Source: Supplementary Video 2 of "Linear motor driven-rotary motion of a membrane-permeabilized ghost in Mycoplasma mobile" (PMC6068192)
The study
M. mobile is a flask-shaped bacterium that glides over solid surfaces using leg proteins on its surface. Earlier work showed that detergent-permeabilised cells ("ghosts") can be made to move again by adding ATP. Here the authors prepare ghosts with a higher detergent concentration (0.013% Triton X-100) than before and examine how they behave on glass at different ATP concentrations, to learn about the motor.

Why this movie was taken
It shows one ghost at 8 μM ATP, a low concentration, on a glass surface at room temperature. Phase-contrast microscopy, 100× objective, no fluorescent marker: the ghost is the dark object on a grey background. Single panel, 128 × 128 pixels, 301 frames about 33 ms apart, just under 10 s in total. The clock at lower left appears to be in seconds (the last frame reads 9:900). The white bar at upper right is 1 μm.

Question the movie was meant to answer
Does a ghost move at this ATP concentration and, if so, what kind of movement is it, and how do its position and orientation change over time?

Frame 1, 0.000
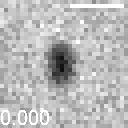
The system is a single *Mycoplasma mobile* ghost: a cell whose membrane has been opened by Triton X-100, so its own ATP has leaked out and the gliding machinery depends on what is in the buffer. In intact cells, hundreds of units cluster around the neck near the tapered front. Each has a leg, Gli349, that binds sialylated oligosaccharides on the surface, with Gli521 thought to pass on force and Gli123 thought to hold the unit together. Inside, a cytoskeletal structure carries proteins related to F-type ATPase subunits, which probably convert ATP hydrolysis into leg strokes. Many legs binding, pulling and releasing carry a living cell forward smoothly at a few micrometres per second.

At 8 μM ATP, motor cycles should be rarer. The harsher detergent may also leave fewer working units, so single strokes might stop averaging out, or the ghost might pivot about a few attachments.

At time zero, the ghost still has enough dense material to give phase contrast, as a compact, slightly elongated body about 0.8 by 0.5 μm. The neck cannot be distinguished, so front and rear are uncertain. It is probably held to the glass by legs, but one frame cannot separate active pulling from passive tethering.

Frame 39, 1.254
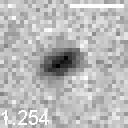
The ghost is rotating clockwise on the glass instead of gliding, most probably because ATP-powered legs pull around a pivot beneath the body. Its long axis passes from near-upright through crosswise by about 0.4 s, near-upright again by about 0.6 s, and on through a second half turn, so it makes about 1.2 turns at an average near 57 rpm. Followed in small steps, its denser end keeps leading the same way.

The pace is uneven. The ghost advances roughly 60° between 0.46 and 0.53 s, swings back about 35° at 0.82 s, and makes almost no net progress from 0.79 to 0.96 s before speeding up again. Small backward swings are what thermal motion on a flexible tether would add.

Its centre stays within about 0.1 µm, whereas a ghost this small adrift in buffer would probably wander several times farther, so legs are probably holding it near the middle. Thermal swivelling should typically net less than half a turn in this time, so one-way turning favours leg-driven torque, though one turn alone is not proof.

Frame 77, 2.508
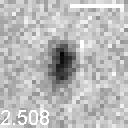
The ghost keeps rotating clockwise about the same attachment and now does so faster, making about 1.8 turns at an average near 88 rpm with no clear backward swing. Such a steady run suits legs that keep pulling in one sense around the pivot, because thermal swivelling would reverse often.

Between 2.08 and 2.31 s its axis ends close to where it began, but the body has made nearly half a turn: it passes through a steep diagonal and upright, and its denser end changes sides. The ghost therefore did not pause there; it was turning at about its fastest. The turning does slow briefly, for example at about 1.25–1.32 s.

The body's centre does not sit exactly on the axis. It circles once per turn at a radius of about 0.04 µm, so the pivot lies near the middle but slightly toward the denser end. A few attachments clustered there would explain this, since widely spaced legs would resist complete turns. With about three turns made in one direction, leg-driven torque is now much likelier than thermal motion.

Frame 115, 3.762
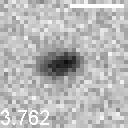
The ghost's rotation falters and reverses briefly, then resumes clockwise, so the torque works against appreciable slack or thermal agitation. Its axis creeps only about 20° clockwise to 2.67 s, then swings back by roughly 85° by 2.77 s. It recovers that loss by about 2.9 s and runs on clockwise until about 3.4 s, the denser end leading throughout. The stretch from 3.14 to 3.33 s is part of this run, a forward turn of about 150°, not a backward swing.

The ghost then nearly stops, turning less than 20° between 3.37 and 3.63 s, before moving on toward crosswise by 3.76 s. In all it makes about 1.2 turns, averaging near 58 rpm.

Other ghost experiments indicate that a foot needs ATP to detach (PMC6935860), so a slow spell could be a leg waiting bound while ATP is scarce. The backward swing could be one leg letting go and a strained tether recoiling, or thermal motion; leg events are not visible. The centre stays within about 0.1 µm, so the attachment holds and any leg force yields torque without travel.

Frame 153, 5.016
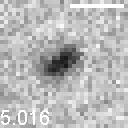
The ghost makes its fastest run so far, turning clockwise about 1.9 times in 1.25 s, near 93 rpm, still around the same pivot. Between 3.93 and 4.19 s it sweeps more than half a turn, passing upright, crosswise and a diagonal before reaching near-upright again, at roughly 150 rpm. Through that run its denser end goes steadily from below to above, so the axis did not merely creep, nor did it swing back.

After that it turns steadily to about 4.52 s, slows for about a tenth of a second near 4.55–4.62 s and again near 4.82–4.92 s, and ends on a diagonal. No backward swing stands out. Alternating runs and slow spells fit legs that pull and then wait bound for scarce ATP, but uneven tether drag or thermal jitter would look similar.

The body looks similarly elongated at each orientation, so it probably lies along the glass instead of tipping on end. Its centre still shifts only about 0.1 µm, so torque is produced without gliding.

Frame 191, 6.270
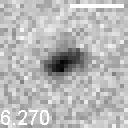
The ghost rotates clockwise for about another 1.5 turns, near 73 rpm, while its legs keep hold and produce no travel. It does not rock back and forth: its denser end leads in one direction throughout, including after 5.64 s.

The pace again changes within single turns. From about 5.15 to 5.48 s the ghost advances only about 55°, then it covers most of a full turn by 6.01 s at roughly 100 rpm. It slows at the end and almost stands still from about 6.17 s, slipping back by about 10° at most. The slow spells could be legs waiting bound for ATP, but they could also come from drag or jitter in the tether.

By now the ghost has made between seven and eight turns, nearly all of them in the same direction. Thermal swivelling of a body this size would probably net no more than about one turn in 6.3 s and would be as likely to go either way. ATP-powered legs exerting a one-way torque are therefore the best explanation.

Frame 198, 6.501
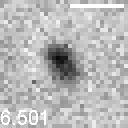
The ghost waits briefly, then turns clockwise by a little under a quarter turn, about 60 rpm over the whole interval. Its axis hardly changes until 6.37 s, extending the standstill that began just before, then swings through crosswise by about 6.40 s and on to a steep diagonal by 6.50 s, slowing slightly at the end. I see no backward swing, and the denser end travels the same way.

Together with the end of the preceding interval, the standstill lasts about 0.2 s. A run of same-direction steps after a wait suits legs that stay bound until ATP arrives and then pull with a consistent torque about the attachment. A single wait could equally be chance, because thermal jitter or drag on the tether can stall a body this small.

The centre stays within about 0.1 µm, so any leg force still yields no gliding.

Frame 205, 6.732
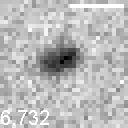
The ghost carries on clockwise for a little over another quarter turn, near 70 rpm, so its legs still hold it near the middle while the body turns around them. Its axis creeps from a steep diagonal to upright by 6.60 s, with almost no change between 6.53 and 6.57 s, then moves faster, reaching a shallow diagonal by 6.73 s. The denser end leads consistently, and the centre stays within about 0.1 µm.

Together with the preceding interval, this makes half a turn in 0.46 s with no clear reversal, which adds to about eight clockwise turns since the start. Small thermal steps should often go backward, so this sustained direction fits ATP-driven leg strokes producing a one-way torque.

The slow and fast phases could reflect legs lingering bound while ATP is scarce, then releasing and pulling. Thermal jitter or uneven tether drag could produce the same unevenness.

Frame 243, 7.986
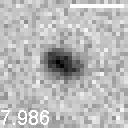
The ghost keeps rotating clockwise about its held pivot, driven most probably by ATP-powered legs. Its denser end goes from one side to the bottom, across to the other side, then up, around and down again, and on to the upper side. This adds about 1.6 turns, near 78 rpm, close to the rate of the half turn just before.

The turning is not smooth. The ghost turns by about 75° in less than 0.1 s near 6.83 s, then stalls from about 7.03 to 7.19 s with backward slips of only about 10°, and then moves off clockwise again. The stall could mean that legs stayed bound until ATP arrived, or that drag and thermal jitter briefly balanced the torque. Individual strokes are not resolved.

The centre still stays within about 0.1 µm, so the legs probably pull off-centre or around a shared pivot, giving torque without gliding.

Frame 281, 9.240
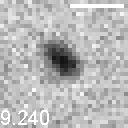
The ghost keeps turning clockwise about its pivot, but with a clear backward swing near the start. It advances about 100° to 8.28 s, passing upright, then swings back by nearly 60° by 8.35 s and hesitates. What looked like a slow creep between 8.18 and 8.42 s is therefore a forward turn, a reversal and a recovery. From 8.38 s it runs clockwise for about 1.4 turns at close to 100 rpm. The net gain is about 1.6 turns, near 75 rpm.

During that run the denser end passes from the upper side down, round and up again, then down to the lower side, and small steps in between go the same way, so the direction is secure.

The backward swing resembles the one near 2.7 s. A strained leg letting go and allowing the tether to recoil, or a thermal kick while few legs hold, could cause it; a leg simply waiting for ATP would more naturally give a halt. The centre stays within about 0.1 µm, so the torque still produces no gliding.

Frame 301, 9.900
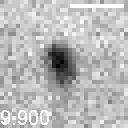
The ghost completes a little over half a clockwise turn around its held pivot, then almost stops, as ATP-powered legs producing one-way torque on and off would do. Its denser end passes from lower on one side through the bottom and across to the other side, reaching near the top by 9.80 s. The steps are fairly even, at roughly 63 rpm.

From 9.77 to 9.90 s the axis moves forward by less than 10° and slips back by about 5°, within measurement error of standing still. A leg waiting bound for scarce ATP could cause this, as could thermal jitter.

The centre ends within about 0.1 µm of its starting place, so this ghost moves by rotating without gliding, about twelve clockwise turns in all at an average near 75 rpm. A consistent direction suggests that the working legs pull with a fixed handedness around the pivot, though the movie has no ATP-free comparison and cannot show individual strokes.

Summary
The system is one *M. mobile* ghost whose opened membrane leaves its gliding units dependent on added ATP. In living cells, Gli349 legs bind, pull on and release surface sugars. Here a few legs probably held the ghost near its middle. Throughout the 9.9 s its body, about 0.8 × 0.5 µm, rotated like a propeller while its centre stayed within about 0.1 µm.

The ghost turned clockwise as viewed from beginning to end, making about twelve turns at an average near 75 rpm. The pace varied from about 55 to 95 rpm between intervals, with bursts near 150 rpm at about 4.0 s. It slowed or stood still for 0.1–0.3 s at a time, as at 3.37–3.63, 6.17–6.37 and 7.03–7.19 s. Three backward swings stood out, about 35° at 0.82 s, 85° at 2.67–2.77 s and nearly 60° at 8.28–8.35 s, each followed by renewed clockwise turning. Legs pulling off-centre would give this torque without travel.

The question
Answered for this ghost. It moves at 8 µM ATP, and its movement is one-way rotation in place: orientation changes continuously clockwise from 0.000 to 9.900 while position stays within about 0.1 µm. The direction is secure because the body axis, the denser end and the small circle traced by the body's centre all give twelve turns. Thermal swivelling of a body this size would typically net about one turn in 9.9 s, in either direction, so a driven torque is required, and ATP-powered legs are its likeliest source. Without an ATP-free comparison, the movie does not itself show that ATP drives the turning, or that the slow spells reflect ATP binding.

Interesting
First, the turning has one handedness throughout. In the companion movie at saturating ATP, two ghosts spinning on the spot also turn clockwise as viewed, whereas in the sialyllactose movie one ghost glides anticlockwise in a circle about 2 µm across before the sugar is added. The leg array may be built asymmetrically, which would bias spinning, or these surviving legs may pull to one side. Sure of the direction here, unsure of the cause. Scoring direction in many ghosts, with ATP-free and non-hydrolysable-analogue controls, would separate these.

Second, the pivot lies near the middle of the body, only about 0.04 µm from its visible centre and toward the denser end, although legs in intact cells cluster around the neck. Detergent may have shortened or collapsed the ghost around its neck, or left a few legs under its centre. Fairly sure of the pivot, unsure why. Labelling Gli349 or Gli521, or electron microscopy of the same ghosts, could locate them.

Third, rotation is interrupted by both halts and backward swings. Halts could be legs waiting bound for ATP, since earlier ghost work indicates that a foot needs ATP to detach (PMC6935860), or tether drag and jitter. Backward swings could be recoil when a strained leg lets go, or thermal kicks. Sure that they occur, low confidence in the causes. Faster angular tracking across ATP concentrations should show shorter halts at higher ATP if binding limits them; preferred stopping angles would suggest tether geometry.

